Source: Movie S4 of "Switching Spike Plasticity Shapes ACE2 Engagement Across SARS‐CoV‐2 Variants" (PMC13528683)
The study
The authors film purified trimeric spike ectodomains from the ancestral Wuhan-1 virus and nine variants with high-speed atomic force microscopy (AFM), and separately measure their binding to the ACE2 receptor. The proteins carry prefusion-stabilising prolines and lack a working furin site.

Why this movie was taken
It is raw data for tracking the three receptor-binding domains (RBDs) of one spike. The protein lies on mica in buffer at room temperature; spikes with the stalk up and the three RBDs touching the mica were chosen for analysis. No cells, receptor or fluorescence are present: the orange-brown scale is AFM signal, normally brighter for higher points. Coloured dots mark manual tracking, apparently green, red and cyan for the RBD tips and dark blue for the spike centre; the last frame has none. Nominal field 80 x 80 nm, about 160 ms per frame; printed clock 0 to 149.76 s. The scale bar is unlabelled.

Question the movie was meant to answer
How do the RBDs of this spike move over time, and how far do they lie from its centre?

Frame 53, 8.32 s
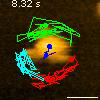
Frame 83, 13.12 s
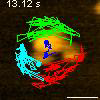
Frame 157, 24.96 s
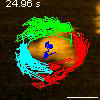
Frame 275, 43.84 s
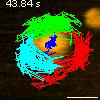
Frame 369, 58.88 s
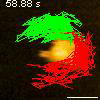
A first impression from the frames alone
S1 lobes seem to detach from the core and rejoin it, as if S1 came off S2 but stayed on a covalent leash. Seen: at 81.28 s a rounded lobe below the core is separated from it by a dim gap. At 119.68 s another lobe sits about 21 nm out on only a faint connector. The notes record further outlying lobes at 7.04 s (about 28 nm), 40.6 s (about 33 nm) and 126.72 s (about 24 nm), the last rejoined by 127.04 s. Some lobes are 10-13 nm wide, more than a lone RBD even with some tip broadening. Known: these ectodomains lack a working furin site, so S1 and S2 remain one chain. Inference: a whole S1 may leave its seat on S2 and be held only by the uncut S1/S2 loop and nearby linkers, then return. In a cleaved spike the same excursion could become S1 shedding. A hinge opening with a thin, unresolved neck, or pulling by the AFM tip, could look the same.

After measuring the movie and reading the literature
Spike arms swing far out on thin necks
In one filmed spike, one arm stands far from the body with only a faint link in 7 of 283 clear frames (4 episodes) and then rejoins it, but the film cannot say whether that arm is a lone receptor-binding domain or the whole S1 half.

The tests that would settle the cause, raw height, different tip forces, and a cleaved or S1-locked spike, cannot be run on this file. What follows is a description of one molecule.

The spike has a bright body and mobile arms. The reader proposed that arms come off and return because S1 leaves S2 on a leash. The excursion is partly confirmed; the identity of the moving part is not.

In 7 of 283 clear frames, in 4 episodes, the link to a far arm falls to half the arm's own brightness or less; in 2 of 283 it falls below 35%. The clearest, at 126.72 s, has its lobe 24-28 nm out, with body and lobe crossed by the same scan lines, so slow scanning did not make the gap. Some lines reach background, but the best joining path stays about 7 noise units above it, so even this lobe is not cut off. It is joined by the next decoded frame. A longer episode, 90.56-91.84 s, keeps a dim neck. Of the reader's examples, 119.68 s has a half-height neck and 81.28 s is only a dip. Two are under tracks.

Three measurements favour an ordinary swing over a separate detached state. Neck strength forms one continuous distribution, necks thin with distance (rho -0.52, n=40), and low-neck lobes are not larger than other lobes, 11.2 against 12.9 nm. Measured widths fit a tip-broadened RBD, but also a compact S1.

Some results go against me. The reach far exceeds an up RBD in cryo-EM, so more than that hinge probably moves. Every low-neck lobe lies left or below, none to the right, which suggests that scanning helps make or hide gaps. Automatic counting does not find three arms in every gap frame.

No near-detached lobe was found in five other movies, though tracks hide most frames; Movie S5 shows far arms on visible necks.

The paper plots arm reach up to 39.6 nm for Beta and 39.5 and 33.0 nm for the Gamma fractions, and calls mica amplitudes an upper bound. No figure could be opened. The group's earlier paper already describes wide arcs on flexible linkers. What is left as new is small: a few frames with a very faint neck. Ordinary wide swing about 0.63, tip effect about 0.20, S1 unseating about 0.12.

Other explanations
1. Whole S1 leaves its S2 seat on an uncut leash (reader): about 0.12. For: long reach; a 7 x 5.5 nm S1-like dome gives FWHM 9.9-12.1 nm at tip radius 2-4 nm. Against: no two-state neck, low-neck lobes not larger, S2 not seen uncovered, construct built to suppress S1 shedding. Magnetic tweezers extrapolate 2.9e-4 per s without force, 0.2 per s at 10 pN: too slow unless the tip or mica pulls. Those are different proteins and conditions. The decisive tests cannot be run.
2. Tip pulling or feedback error that moves the arm or deepens the gap: about 0.20. For: 0 of 12 lobes on the right have a saddle/lobe <=0.5, while low necks occur left and below; streaks trail to the right and could fill gaps there; setpoint and force were not varied. Against: 793 is smooth over many scan lines; the earlier paper reports no noticeable dragging.
3. Slow-scan timing: possible for lobes below the core (567-575, 749). Not the cause in 793, where lobe and core share lines.
4. Neighbour or debris: about 0.05. The neighbour stays upper right.

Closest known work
PMC9789309 (opened), nearest: same group and method, Wuhan-1 spike. Three open RBDs reach 10-20 nm with fast arcs, far wider than cryo-EM; the authors attribute the dynamics to flexible linkers joining RBDs to the core helices. Same: wide swings on flexible linkers. Left as new: only rare frames with a very faint neck, in one molecule.
PMC8406658 (opened in part): force-driven S1/S2 detachment, 26.6 nm extension at about 11 pN. Differs: pulling, not imaging.
PMC8420505 (opened in part): HS-AFM of spike with lectins; no detachment in the passages read.
PMC10573103 and PMC9352689 (abstracts only): open quaternary forms in solution; an S2 epitope exposed on open spikes. They make S1 moving aside plausible.
PMC7883093 (abstract only): HS-AFM of isolated S1; not used.

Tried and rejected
Fixed-threshold component counts: dominated by streaks and fragments. First saddle list: contaminated by the neighbour, excluded in a check. Lobe volume fraction 0.13-0.14: not used for mass, because of tip dilation and display scaling. Gap-floor model: bodies 6 nm apart give a floor of 0 to 0.70 of lobe height for tip radius 2-6 nm, so a residual floor neither proves nor excludes a connector. Frame 539: streak. Corrected on review: gap lobes are not clear of all signal (best path 7 noise SD in 793 and 819), three arms are not found automatically in every gap frame, and gap direction is biased.

